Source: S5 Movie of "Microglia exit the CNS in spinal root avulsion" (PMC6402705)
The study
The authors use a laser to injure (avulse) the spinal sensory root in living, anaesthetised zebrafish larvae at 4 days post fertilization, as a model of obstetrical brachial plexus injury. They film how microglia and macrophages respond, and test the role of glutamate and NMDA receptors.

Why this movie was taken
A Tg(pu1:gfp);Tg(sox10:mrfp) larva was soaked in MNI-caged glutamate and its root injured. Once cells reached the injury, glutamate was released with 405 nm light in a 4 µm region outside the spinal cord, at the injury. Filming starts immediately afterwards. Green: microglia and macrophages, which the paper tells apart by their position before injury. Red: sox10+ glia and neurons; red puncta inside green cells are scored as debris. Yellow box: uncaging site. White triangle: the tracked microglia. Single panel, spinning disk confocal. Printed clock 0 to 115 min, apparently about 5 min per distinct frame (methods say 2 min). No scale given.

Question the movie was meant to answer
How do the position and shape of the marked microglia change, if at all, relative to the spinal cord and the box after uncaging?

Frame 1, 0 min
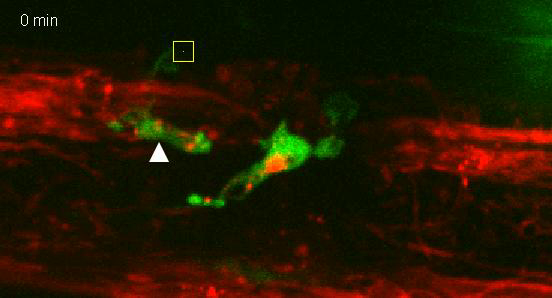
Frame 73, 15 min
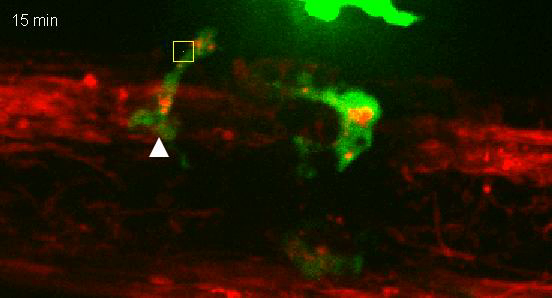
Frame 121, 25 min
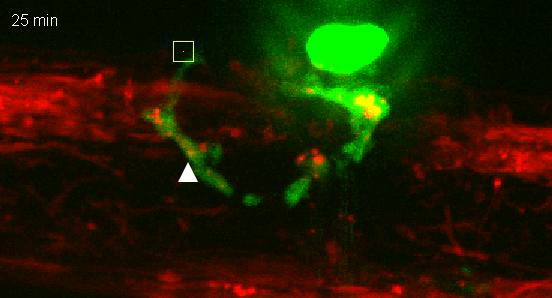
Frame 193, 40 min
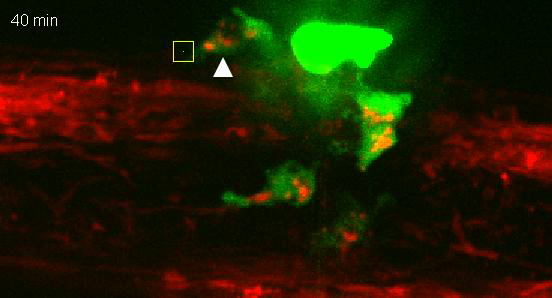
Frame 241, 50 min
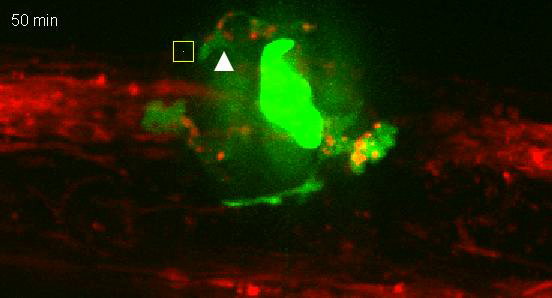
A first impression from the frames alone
Processes from several pu1+ cells keep converging on one deep, unlabelled spot in the cord. Seen: the neighbour's beaded process ends here at 0-10 min. The tracked microglia's deep end and pu1+ pieces meet here at 20-25 min. The third cell's tail points here at 35-40 min, an unowned process lies here at 50-55 min, and long processes return at 90, 95 and 110 min, some from opposite sides. The meeting place seems to shift in the same direction as the sox10+ tissue. Tips are often swollen, beaded or left as pieces. Inference: something unlabelled and fixed in the tissue may attract them, such as an injured or dying sox10-negative neuron, a degenerating axon end or a vessel. The notes treat each process separately and do not explain the shared target. A simple low-resistance path along an axon tract is the main alternative.

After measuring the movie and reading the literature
Microglia return to one wound edge
In one injured zebrafish spinal cord, arms of immune cells lay on the same deep strip of the wound in 14 of 24 images over two hours; the strip is a line continuing a thin fibre rather than a single spot, and why the arms go there was not tested.

The tests that would identify the target could not be run: there is no image of this field before injury, no depth, and no label for axons, vessels or dying cells. What follows is one larva and 24 distinct images.

The first reader saw processes from several pu1+ cells meeting at one deep place and suggested a hidden attractor. The return is real; the single spot is not supported. After removing a drift of 64 px along and 13 px across the cord, processes lie on the same deep strip in 14 of 24 images. By eye, most visits come from the right-hand neighbour, which Fig 3D appears to mark as a second microglia; cells on the left reach or nearly reach it in about four. The strip's lower edge is steadier in tissue coordinates than in raw ones (SD about 4.2 against 6.6 px over all 13 measurable images; 3.1 against 4.6 without the 95 min outlier). The search window favours this result, and the trend rests on two late images.

The ends of the processes spread over about 100 px along the cord. In seven images the process runs along the strip. A thin sox10+ fibre comes in from the left and fades at the gap; the strip overlaps its end and continues its course. A cut fibre is a natural reading, but inferred.

The strip may be one side of an oval outline. Occupancy is 0.27 at its rim and 0.02-0.06 in its inner part, and rim exceeds interior in 24 of 24 images, but the oval was fitted to those images. Random rotations gave as large a void in 2 of 60 draws, and one as well surrounded in none. Against the ring, separate halves of the movie do not return the same void, branches enter the interior in at least four images, and a macrophage overlies it in five.

The best reading, at about even odds, is that microglia work along the deep border of the laser wound. A fibre used as a track, an elongated unlabelled object, or chance arms from few cells remain possible. Other movies give limited help: S3 shows cells along one edge of a large gap, whereas S2 and S10 show them inside small injuries (1 of 3 for, 2 of 3 against).

Fig 3D prints this arrangement; the text and figures I read do not describe or measure it. The nearest paper I opened shows zebrafish spinal microglia reaching for and engulfing single ablated neurons. Border positions days after mammalian injury are known from abstracts. What is left as new is repeated return to an elongated strip within two hours.

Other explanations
(1) A longitudinal fibre or tract used as a route, unrelated to the wound edge: about 0.27. FOR: processes turn to run along the fibre's line in 7 images. AGAINST: cells also lie on the left, dorsal and right sides. Not separable from the best explanation here.
(2) One unlabelled attractor (dying neuron, axon tip, vessel; the first reader's idea): about 0.12. FOR: repeated return, bead-like pieces. AGAINST: ends spread about 100 px along the line. An elongated unlabelled object such as a vessel is not excluded.
(3) Arrangement by chance, from the arms of mainly one neighbour plus a left cell: about 0.1. FOR: few cells, one supplies most visits, 2 of 60 rotations give as large a void, split halves disagree. AGAINST: similar depth over 110 min after registration, though the window helps this.
(4) Glare, drift or repeated frames: about 0.01. Segments are clear at 0, 5, 10 and 110 min away from glare, and repeats were collapsed.

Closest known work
Nearest paper opened: PMC4553390 (passages). Zebrafish spinal microglia extend processes to a UV-ablated neuron and engulf it in 20-30 min. Same: tissue, live imaging, processes toward laser damage. Left as new: repeated return over about 2 h to an elongated, tissue-fixed strip at a larger lesion, in one larva.
Not opened, abstracts only: PMC8502808 (microglia around mouse cord lesion borders, days 7-14); PMC9271831 (microglia interweave round the lesion edge as a microglial scar); PMC13476746 (microglia migrate to cortical laser lesions). These share the border position but describe later or whole-cell movement. Early shielding of brain laser lesions by microglial processes is established knowledge, not checked in a paper here.

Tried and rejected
Single point target: not supported (ends spread about 100 px). Closed permanent ring: not claimed, as split halves disagree. First grid ellipse fit hit its size limit and was replaced by angular peaks, residual 11 px. Direct long-range registration failed because its search window was smaller than the drift. Two scripts gave no output and are not used. 95 min was an outlier in the lower-edge test; both versions are reported. The macrophage overlies the interior (up to 31% of it), so the core is not shown to be impassable. Other movies were not registered.

